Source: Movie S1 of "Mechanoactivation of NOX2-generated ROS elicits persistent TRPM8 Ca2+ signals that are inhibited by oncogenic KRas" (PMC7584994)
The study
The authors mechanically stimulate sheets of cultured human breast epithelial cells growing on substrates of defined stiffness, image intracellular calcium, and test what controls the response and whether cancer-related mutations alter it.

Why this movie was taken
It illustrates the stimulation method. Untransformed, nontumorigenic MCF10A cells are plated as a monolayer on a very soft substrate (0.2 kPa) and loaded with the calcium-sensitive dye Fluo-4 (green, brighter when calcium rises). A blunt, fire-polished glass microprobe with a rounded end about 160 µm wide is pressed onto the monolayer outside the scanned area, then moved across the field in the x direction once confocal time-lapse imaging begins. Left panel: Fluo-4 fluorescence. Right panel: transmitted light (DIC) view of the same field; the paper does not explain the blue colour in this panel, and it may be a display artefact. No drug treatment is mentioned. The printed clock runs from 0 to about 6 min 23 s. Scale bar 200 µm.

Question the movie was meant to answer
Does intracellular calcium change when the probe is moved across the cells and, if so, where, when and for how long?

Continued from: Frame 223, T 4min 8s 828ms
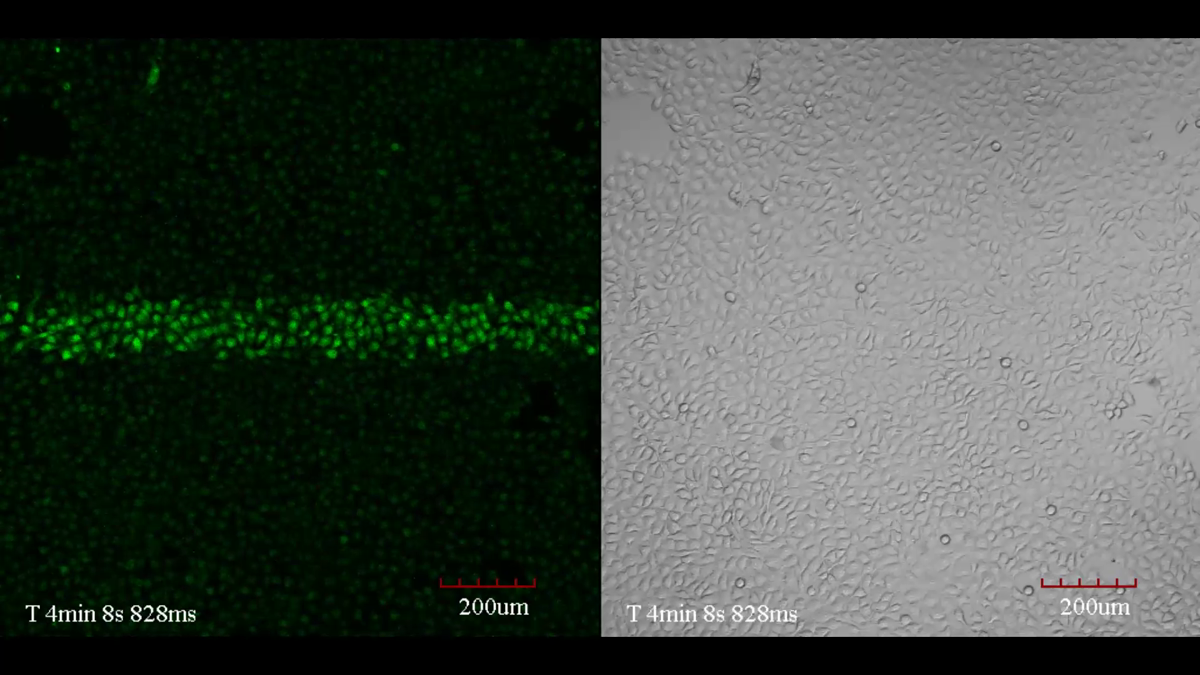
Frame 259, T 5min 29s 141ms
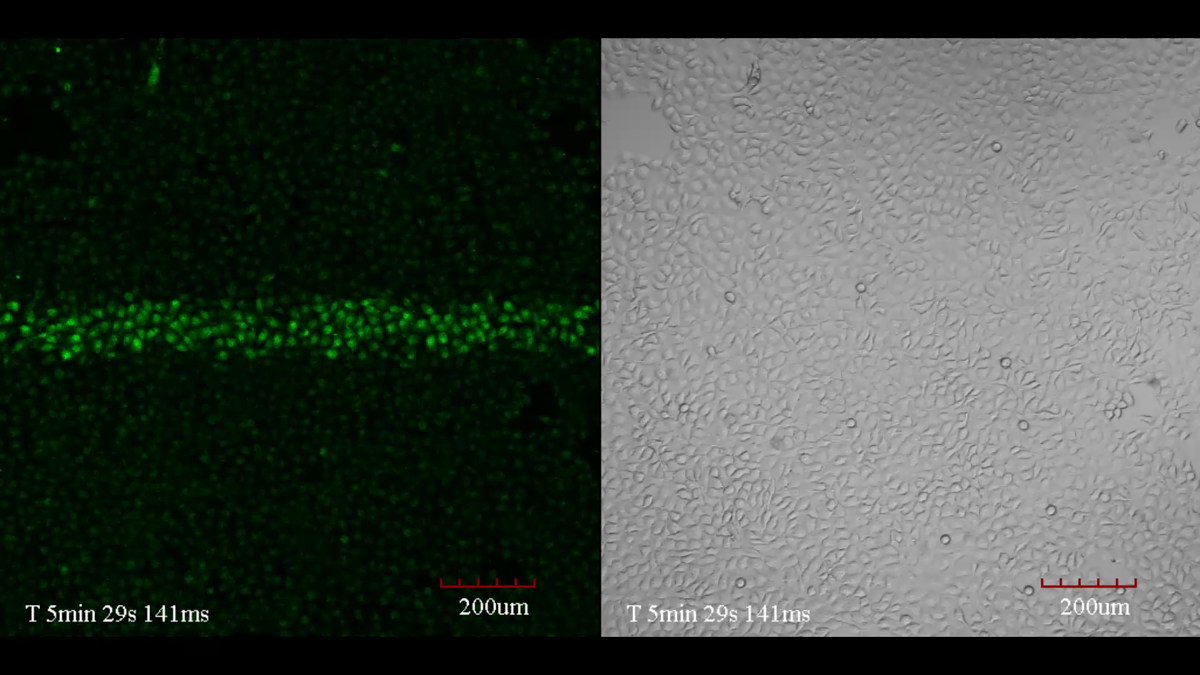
The touched MCF10A cells keep their calcium raised more than five minutes after contact, but the excess has now fallen to about half of its peak. Fluo-4 above baseline drops by about an eighth over these 80 s, still slowing. Several cells at the track's margins are back near baseline while those along its centre stay bright, so recovery works inward from the edges. Calcium supply in the central cells therefore probably nearly matches removal by pumps, with store-operated or another lasting entry route a reasonable guess. The isolated bright patch does not fade, so bleaching is unlikely to explain the decline.

Two single cells that the probe never crossed, each about 200 µm outside the track and on opposite sides of it, begin to brighten in this interval. Cells between them and the track stay quiet, so these look like independent, probably spontaneous events and not a wave reaching the flanks.

The cells appear to tolerate the prolonged load so far. In the transmitted view, the track is hard to tell from the untouched sheet, with no obvious wave of rounding or detachment, which argues against widespread lethal injury, although subtle membrane damage would not be resolved here. The rounded cells beside the track have essentially stopped moving.

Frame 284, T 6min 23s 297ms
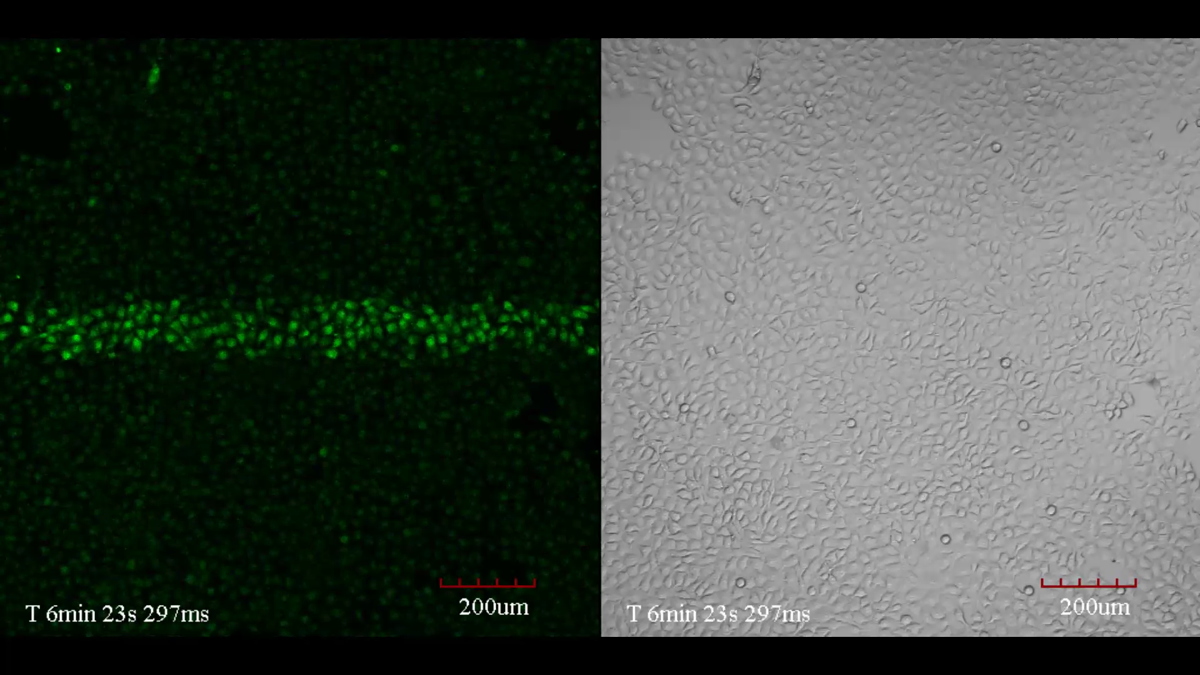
The touched MCF10A cells along the centre of the track still hold calcium well above their neighbours when recording ends, more than six minutes after contact, so the movie gives only a lower limit on how long their response lasts. Over these 54 s Fluo-4 above baseline falls by roughly a further 8%, to a little under half of its peak, and more edge cells come back near baseline. None visibly fires again. The two isolated cells outside the track go on brightening, still with quiet cells around them.

Shear from the probe therefore raises calcium almost only in the cells it crosses, about 1 to 2 s after the glass has passed and so probably 2 to 3 s after first contact, and the rise far outlasts both contact and visible recoil. Recovery is slow and starts at the margins, which uniform bleaching would not produce. The unrecruited flanks argue against far-reaching ATP or gap-junction signalling, but not against ATP acting within the track. Lasting entry remains my best guess for the plateau; separating it from store release or slow membrane leak would need calcium-free medium, channel blockers and a membrane-integrity dye.

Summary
At rest, the MCF10A sheet keeps cytosolic calcium low, and Fluo-4 is dim at 0 s. From about 2 to 16 s the glass tip crosses at roughly 100 µm/s, pushing cells into the soft gel and drawing those behind it toward the glass. The touched cells raise calcium one after another, about 1 to 2 s after the glass has passed, and each keeps brightening for several seconds. By 18 s the whole track has responded, and the signal peaks near 34 s. The sheet recoils without a visible tear, quickly at first and then by creep that is nearly finished by 1 min 28 s.

Calcium then falls slowly and ever more gradually. Fluo-4 above baseline is about 85% of its peak at 1 min 28 s, 65% at 2 min 49 s, half at nearly 5 min and 44% at 6 min 23 s. Untouched cells and the isolated bright patch show no matching loss, so simple bleaching is unlikely, though slow dye loss from touched cells is not excluded. The track's margins recover first, and some edge cells are back near baseline by the end. Pumps therefore seem to be slowly overtaking a lasting calcium supply, probably entry, although prolonged store release or membrane leak remains possible.

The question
Yes: moving the probe raises calcium, almost only in the strip of cells it crosses. The start is dim (0 s), the lit strip trails the tip (8 s, 14 s), and the full track is lit with quiet flanks at 1 min 28 s. The movie answers whether and where clearly. It answers when partly: 2 s scans and defocus under the glass place onset about 1 to 2 s after the glass passes, probably 2 to 3 s after first contact. Duration varies with position: minutes at the margins, and over six minutes along the centre, where cells are still bright at the end. One unrepeated run, without a calibrated dye or inhibitors, cannot identify the calcium source. The authors' legend states that the response is independent of cell damage; this movie fits that, since dye is retained and no tear opens, but cannot prove it.

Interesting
1. Cells at the track's margins recover first: between the peak and 6 min 23 s they lose about 60 to 80% of their excess signal, against half along the centre. Edge cells fade more even when compared with central cells of similar starting brightness. Weaker strain may open fewer channels or do less damage. Sure of the pattern, unsure of the cause. Test by mapping strain with gel beads against each cell's decay.

2. Calcium outlasts visible strain by minutes. A chemical memory could sustain it, such as store-operated entry or oxidants acting on channels; in heart, stretch makes NADPH oxidase 2 produce oxidants that prime calcium channels (PMC7432954). The persistence is certain; the mechanism is a guess. Test with late calcium removal, antioxidants, channel blockers and a membrane-integrity dye.

3. Neighbours stay quiet beside cells with prolonged high calcium. Gap junctions may be closed, or ATP too dilute or quickly degraded. Two single cells about 200 µm from the track brighten after 4 min, but cells between stay quiet, so these are probably spontaneous. Sure of the lack of visible spread, unsure why. Test with dye transfer, added ATP and ectonucleotidase inhibitors.

